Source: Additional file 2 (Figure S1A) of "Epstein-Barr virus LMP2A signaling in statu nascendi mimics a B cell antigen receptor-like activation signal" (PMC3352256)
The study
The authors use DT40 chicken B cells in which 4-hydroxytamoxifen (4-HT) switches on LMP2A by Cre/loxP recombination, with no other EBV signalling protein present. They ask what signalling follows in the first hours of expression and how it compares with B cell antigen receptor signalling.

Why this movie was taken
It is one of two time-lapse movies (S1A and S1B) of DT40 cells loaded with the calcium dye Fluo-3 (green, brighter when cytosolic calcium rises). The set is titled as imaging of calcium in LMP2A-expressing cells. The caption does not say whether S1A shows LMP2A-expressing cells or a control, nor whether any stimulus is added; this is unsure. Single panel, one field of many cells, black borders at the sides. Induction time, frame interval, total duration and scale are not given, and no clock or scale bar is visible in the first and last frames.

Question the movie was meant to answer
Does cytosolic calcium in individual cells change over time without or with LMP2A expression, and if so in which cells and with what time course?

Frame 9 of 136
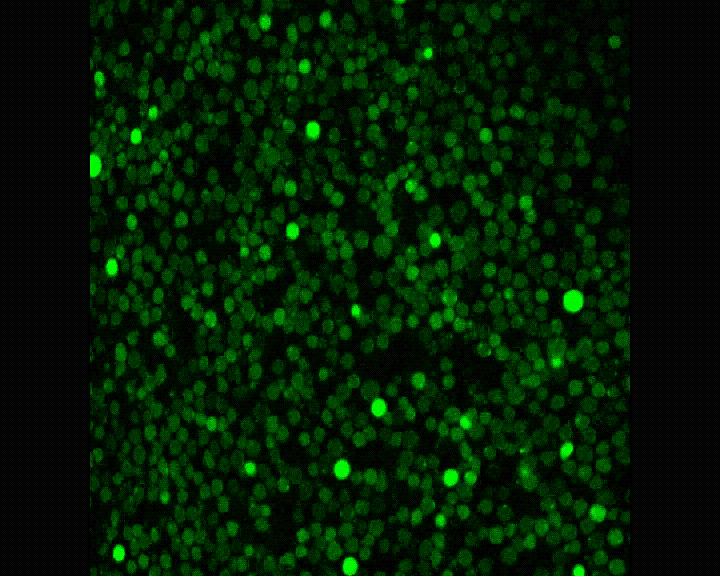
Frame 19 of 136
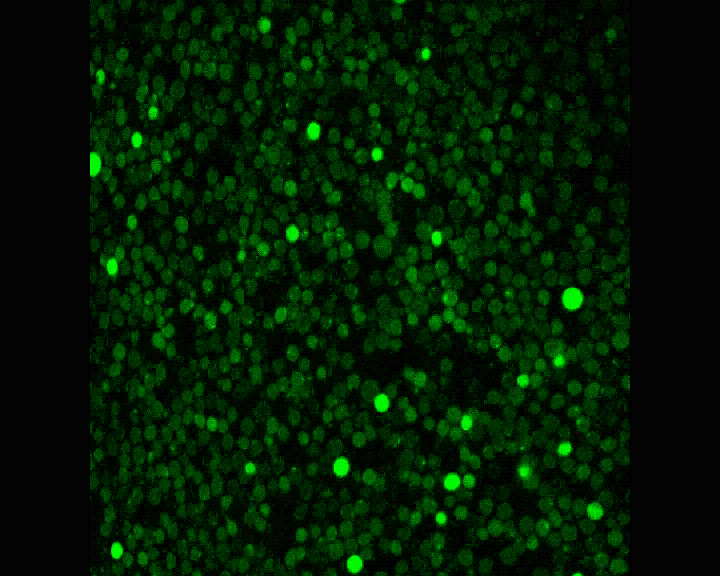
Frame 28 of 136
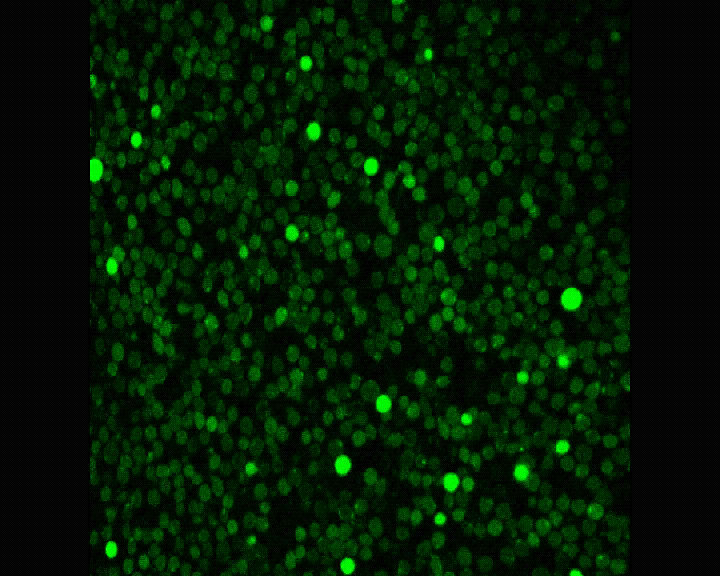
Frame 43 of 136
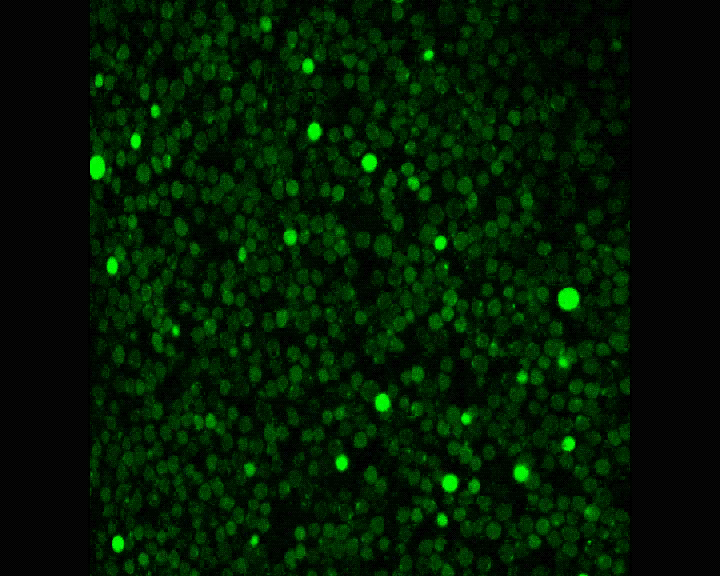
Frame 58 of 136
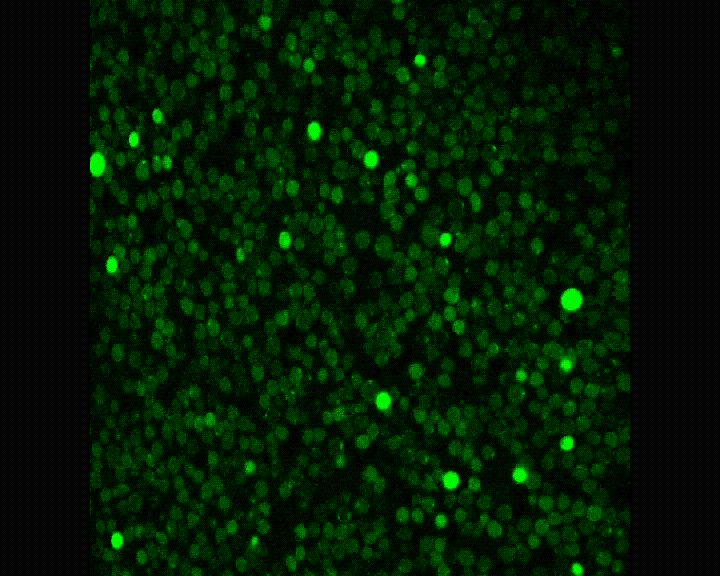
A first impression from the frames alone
One cell rises repeatedly, holds a plateau, rests, then flares again while its neighbours stay quiet. Seen: at constant outline, this cell brightens early, is bright in most sampled frames from 28 to 51, sinks to its neighbours' level by about frames 73-97, and is bright again at 108 and around 126-132. Established: ER refilling and IP3-receptor feedback can produce repeated release, and Orai entry can hold a plateau. Inference: the cell switches between plateau and spiking modes, so its drive changed over time. It is the clearest single-cell calcium time course here and the most direct answer to the movie's question.

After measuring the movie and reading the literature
One untreated B cell repeatedly fires calcium signals
In the control film, made without switching on the viral protein, 1 of 305 tracked B cells brightens repeatedly, stays bright for minutes, goes quiet and flares again; frequent spiking is seen in 77 of 565 cells when the viral protein is on.

No test of cause could be run: there is no LMP2A marker, second dye, z-stack, blocker or second control film. What follows is one cell in one film.

The time course is real. The movie holds 91 unique images at 20 s each. One cell spikes from 1.7 min, is held high from about 7.7 to 11 min, sinks to 1.2 times its neighbours by 18 min, flashes at 23.7 min and flares at 27.7 and 28.7 min, with peaks of 3.2-3.6 times the neighbour median. Twelve neighbours do not follow (difference correlations -0.24 to 0.12). Continuous crops and a median step of 0.7 px show one cell, not a succession. Codec key frames and slow bleaching do not explain the flares.

Some measurements go against a clean reading. Fitted area correlates with brightness (rho 0.64). In the first ten minutes' spikes the effect is tiny, 110 against 108 px2 for about twice the amplitude, but late it is 85 against 66, and a granule appears as the cell seems to shrink. Focus or stress may thus add to the slow dimming. The plateau is near clipping, and 20-s sampling cannot resolve spikes that recur about every 40-50 s in Fig 3B.

The context unknown to the first reader is that S1A is the untreated control and S1B the LMP2A-induced sample. At least five prominent peaks occur in 1 of 305 control cells (CI 0.01-1.8%) and 77 of 565 induced cells; among cells of similar baseline it is 1 of 61 against 38 of 189. Plateau-rest-flare sequences also occur in S1B, about seven convincing by eye. This supports the authors' claim that LMP2A greatly raises calcium activity, and shows the control is not wholly silent, which the flat representative trace in Fig 3B does not convey and the text read does not mention.

Why this cell is active is untested: rare spontaneous or tonic signalling, leaky recombination (a bulk blot, Fig 1B, a check, could not exclude it), or stress. That its drive changed is an inference too far, since feedback alone can alter spike shape in one trace (PMC12341962) or give bursts on a plateau with gaps (PMC10641176). Rare unprompted B-cell calcium signals are known in mice (PMC4702216). What is left is a footnote on this control: one active DT40 cell among 305.

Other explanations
1) Axial movement/focus as the main cause, 0.08. For: area-brightness correlation 0.64; late area 85 bright vs 66 dim. Against: near-constant area early (110 vs 108), 20-s jumps, unaffected neighbours, fixed position. 2) Different cells through one place, 0.02. Against: continuous crops, median step 0.7 px. 3) Lamp, bleaching or codec, 0.01. Against: bleaching slow (to 0.67), neighbours uncorrelated; codec jumps at 25, 49, 73, 97, 121, not at 108, 126, 130. 4) Stressed or dying cell as the cause of real calcium signals, about 0.2. For: baseline brighter than 93% of tracked cells, late apparent shrinkage and granule. Against: returns repeatedly to near neighbour level. Untested. 5) Leaky LMP2A, about 0.25. For: same pattern as S1B; untreated cells slightly more IP3 than parental DT40 in Fig 3A, error bars close. Against: Fig 1B shows no clear LMP2A band at 0 h, but a bulk blot could not see 1 cell in 300. Untested. 6) Real change in drive: untestable with clipped 20-s single-dye data.

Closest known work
Nearest: PMC4702216 (opened at passages): a small number of B cells in unimmunised mice show sporadic transient Ca2+ signals, about 5% in bone marrow. Same: rare unprompted signalling B cells. Differs: mouse, in vivo, contacts and antigen possible. PMC3352256 (source, opened): same cells, LMP2A spiking and a post-BCR peak-rest-spikes trace; no active untreated cell reported. PMC8060033 (opened at passages): fluctuating B-cell calcium in vivo, tied largely to contacts. PMC10641176 (opened at passages): bursts on a raised plateau with quiet gaps in stimulated Jurkat cells. PMC12341962 (opened at passages): thin to broad spikes within one trace, HEK293 with agonist. PMC12354650: abstract only, spontaneous oscillation in HL60 depends on PLC-gamma2. Left as new: only that 1 of 305 untreated DT40 cells here does this; my searches found no open report in resting DT40, which is not proof of absence.

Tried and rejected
Tracks of >=60 unique images: A 305, B 565. A tracks less well (dimmer, more moving cells), so A rates are approximate; the contrast holds with a purely relative threshold (1/305 vs 62/565) and matched baseline (1/61 vs 38/189). Eleven A tracks had >=3 peaks at the loosest threshold. Viewed all ten besides the target: 441,67; 517,156; 146,89; 239,298; 330,355; 339,372 are dim cells with moving or overlapping neighbours; 622,278 is at the image border and leaves; 521,473 is blurred and comes up slowly; 621,45 moves and flares once; 206,289 has a sharp isolated flash and looks genuine. So a few control cells flash once. 131,221 is bleaching plus a late spike. Positive control: the same code finds 77 cells with >=5 peaks in S1B. Count against exclusivity: the plateau-rest-flare rule also hits false cases (A 1 of 2, B about 5 of 12). Period analysis not attempted: Fig 3B spikes recur about every 40-50 s, near two samples. Cre-leak searches gave no direct hit.

